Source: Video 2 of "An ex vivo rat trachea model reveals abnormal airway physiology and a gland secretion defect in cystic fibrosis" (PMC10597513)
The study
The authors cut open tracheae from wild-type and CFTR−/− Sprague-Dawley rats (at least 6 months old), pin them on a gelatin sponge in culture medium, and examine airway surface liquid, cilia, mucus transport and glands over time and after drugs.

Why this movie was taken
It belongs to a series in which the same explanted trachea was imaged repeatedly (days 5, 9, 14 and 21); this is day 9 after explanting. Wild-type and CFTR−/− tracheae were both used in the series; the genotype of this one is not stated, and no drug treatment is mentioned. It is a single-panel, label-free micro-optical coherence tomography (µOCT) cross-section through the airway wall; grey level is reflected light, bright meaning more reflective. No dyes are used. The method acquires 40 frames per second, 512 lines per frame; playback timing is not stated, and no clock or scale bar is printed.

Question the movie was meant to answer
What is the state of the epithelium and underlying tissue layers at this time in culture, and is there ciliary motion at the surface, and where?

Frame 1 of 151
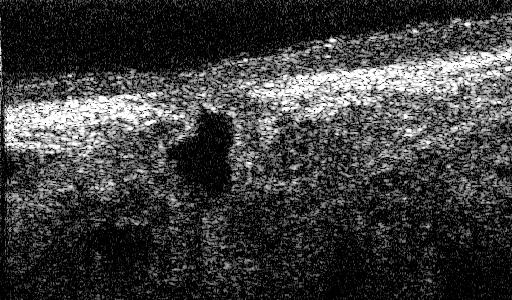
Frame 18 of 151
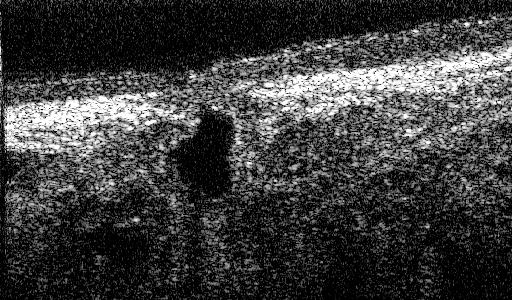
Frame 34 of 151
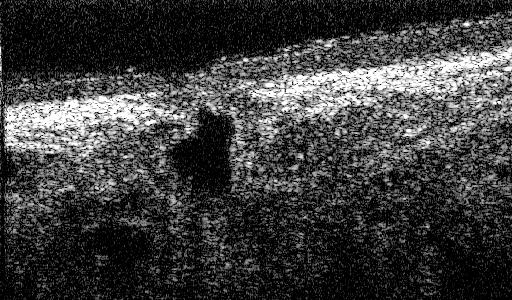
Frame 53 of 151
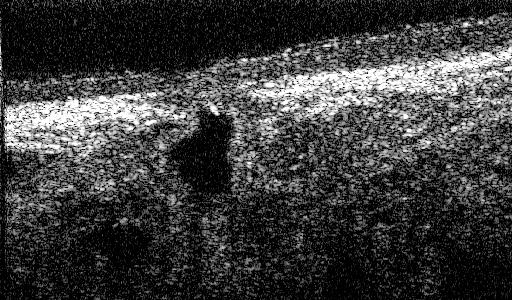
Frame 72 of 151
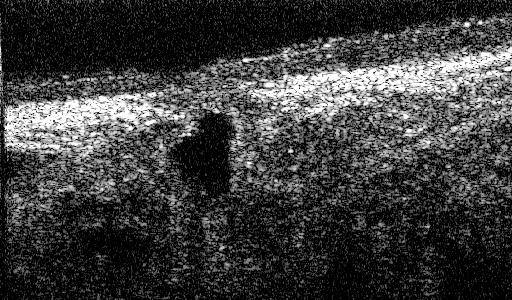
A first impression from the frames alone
The gland rate is about twice the surface rate: faster cilia, frequency doubling or aliasing?. Seen, from the notes: the roof, strip and straight wall repeat near 19 per second and the overlying surface near 9 to 10, assuming 40 frames per second. Inference: the near 2:1 ratio deserves suspicion. A structure that crosses the imaging plane twice per beat brightens at twice its beat rate, so gland cilia might beat at the same rate as the surface. Alternatively, a true rate just above 20 would fold down to about 19. If neither applies, duct cilia really beat about twice as fast as surface cilia a short distance away, which could reflect lower mucus load or different fluid.

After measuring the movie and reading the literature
One gland duct flickers faster than nearby surface
In one live rat windpipe scan, the moving lining of one gland duct flickers 15 to 20 times per second while most of the nearby surface flickers 5 to 13 times, but the two other scans with a measurable gland show no such difference, and no high-speed recording exists to prove the true beat rate.

The deciding tests, faster recording, a second plane and cooling, cannot be run on this file, and repetition came out against any general claim: 0 of 2 other movies with periodic gland signal show a fast gland.

A day-9 rat trachea explant shows a dark gland cavity joined to the airway surface by a narrow strip, and its lining flickers rhythmically. At the stated 40 frames per second, 17 of 18 significant duct tiles peak at 15-20 per second; 10 further tiles show no significant peak. On the surface, 25 of 26 significant tiles peak at 5-13 and one, at the image edge, at 18.4. The contrast is real in the pixels. The first reader's fixed two-to-one ratio is not: there are several duct rates and many surface rates, and the fast zone reaches the surface at the duct mouth.

Vibration fails because tissue away from the duct has no 18-20 excess, although two other movies carry an exact 20 Hz artefact. Folding probably touches the roof, whose peak lies against the 20 Hz limit, but would only mean a still faster beat. Doubling, a structure seen twice per beat, is the serious rival. It should leave a half-rate line unless crossings are almost symmetric (simulation). Five of six duct regions show none beyond the off-band range; in roof and wall an injected line at half the peak amplitude would have been seen. The slope does show a weak half-rate excess, and slope and floor show nominal phase coupling. Absence of a subharmonic is therefore evidence, not proof.

I hold at about 60% that most of this duct's moving lining beats faster than most surface around it. What is seen is an apparent rate contrast; that the movers are cilia is inferred, and every cause, such as mucus load or fluid, is untested. On day 5 gland spots run near 4-5 per second and on day 21 gland linings run 4-7, close to their surfaces. The deeper cavity in the same field has no stable rate. A fast patch that happens to lie in a duct is more likely than a duct-specific programme.

The paper shows this field in Fig 2C but marks only surface cilia and plots trachea-mean rates of about 7.5-11; its gland analysis concerns plugging. Ciliated ducts are known in humans, and at duct mouths in pigs; only the rate contrast in this one duct is left as new, and searches found no such comparison.

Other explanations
1. Frequency doubling of an 8-10 Hz beat, about 0.27. For: halved duct rates (8-10 Hz) would match the nearby surface; weak half-rate excess in slope; near-symmetric crossing cannot be seen; one surface edge pair reads 18.4 beside 9.4 Hz. Against: no subharmonic in 5 of 6 duct regions; near-perfect symmetry would be needed in several differently oriented walls. The edge pair itself has no half-rate line and no significant coupling (p=0.29).
2. Folding of a rate just above 20 Hz: about 0.4 for roof or strip, but it makes the duct faster still. Scan phase within a frame (0.6-2.7 degrees) cannot decide.
3. Instrument vibration: about 0.03. S5 and S6 do show an exact 20 Hz artefact in stroma; main-movie tissue does not.
4. A locally fast patch that merely happens to be in a duct: about 0.6 given a true contrast, because the surface alone varies 5-13 Hz and 0 of 2 other glands are fast. It limits generality, not the contrast.
5. Mucus or speckle flicker rather than cilia: about 0.07; narrow peaks argue against, but it may fit the deeper cavity.
Items 2 and 4 are compatible with the main claim and are not exclusive shares.

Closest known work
Nearest opened: PMC8794846: human gland ducts have ciliated cells; in pigs ciliated pseudostratified epithelium only dips into the duct mouth; beating is speculated to pull mucus up long human ducts. Same: cilia in ducts. Left as new: a rate contrast between one rat duct and its surface; no rates in the passages read. 
PMC3553101 (opened): µOCT of swine and human trachea including gland ducts; swine surface CBF 10.55 Hz; no duct CBF in the passages returned. 
PMC11444503 (opened): µOCT at 100 fps, ferret surface CBF about 13.5 Hz; no gland passages. 
PMC4538602 (opened): oviduct OCT sampled at 100 Hz because rates up to 25 Hz are expected. 
PMC3953516 was opened but returned no match. PMC5561030, PMC8008965, PMC5596833, PMC12566158: listings only. 
Searches for duct against surface beat rate found no measurement; they cover titles and abstracts of open papers only.

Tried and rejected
Scan-line phase to tell folded from true rates: too small, swamped by local phase gradients. Second harmonics: uninformative for folding, since f and 40-f fold alike; the roof's excess near 1 Hz (3.38) is confounded with slow drift, and small excesses at folded 2f in lower left (1.7-2.0) and floor (1.7) were not resolved. Quadratic phase coupling: weak test, floor p=0.04 and slope p=0.08 of 11 regions; the first version crashed before the roof and was redone with a better null. Fixed 2:1 ratio: rejected. Global vibration: rejected. First peak map, dominated by slow drift, replaced. Day-21 gland: one weak 17.1 Hz peak (1.41, in one sub-box) lies below the main-movie null of 1.76 and was not counted. Duct tiles were hand-placed on the mean image.

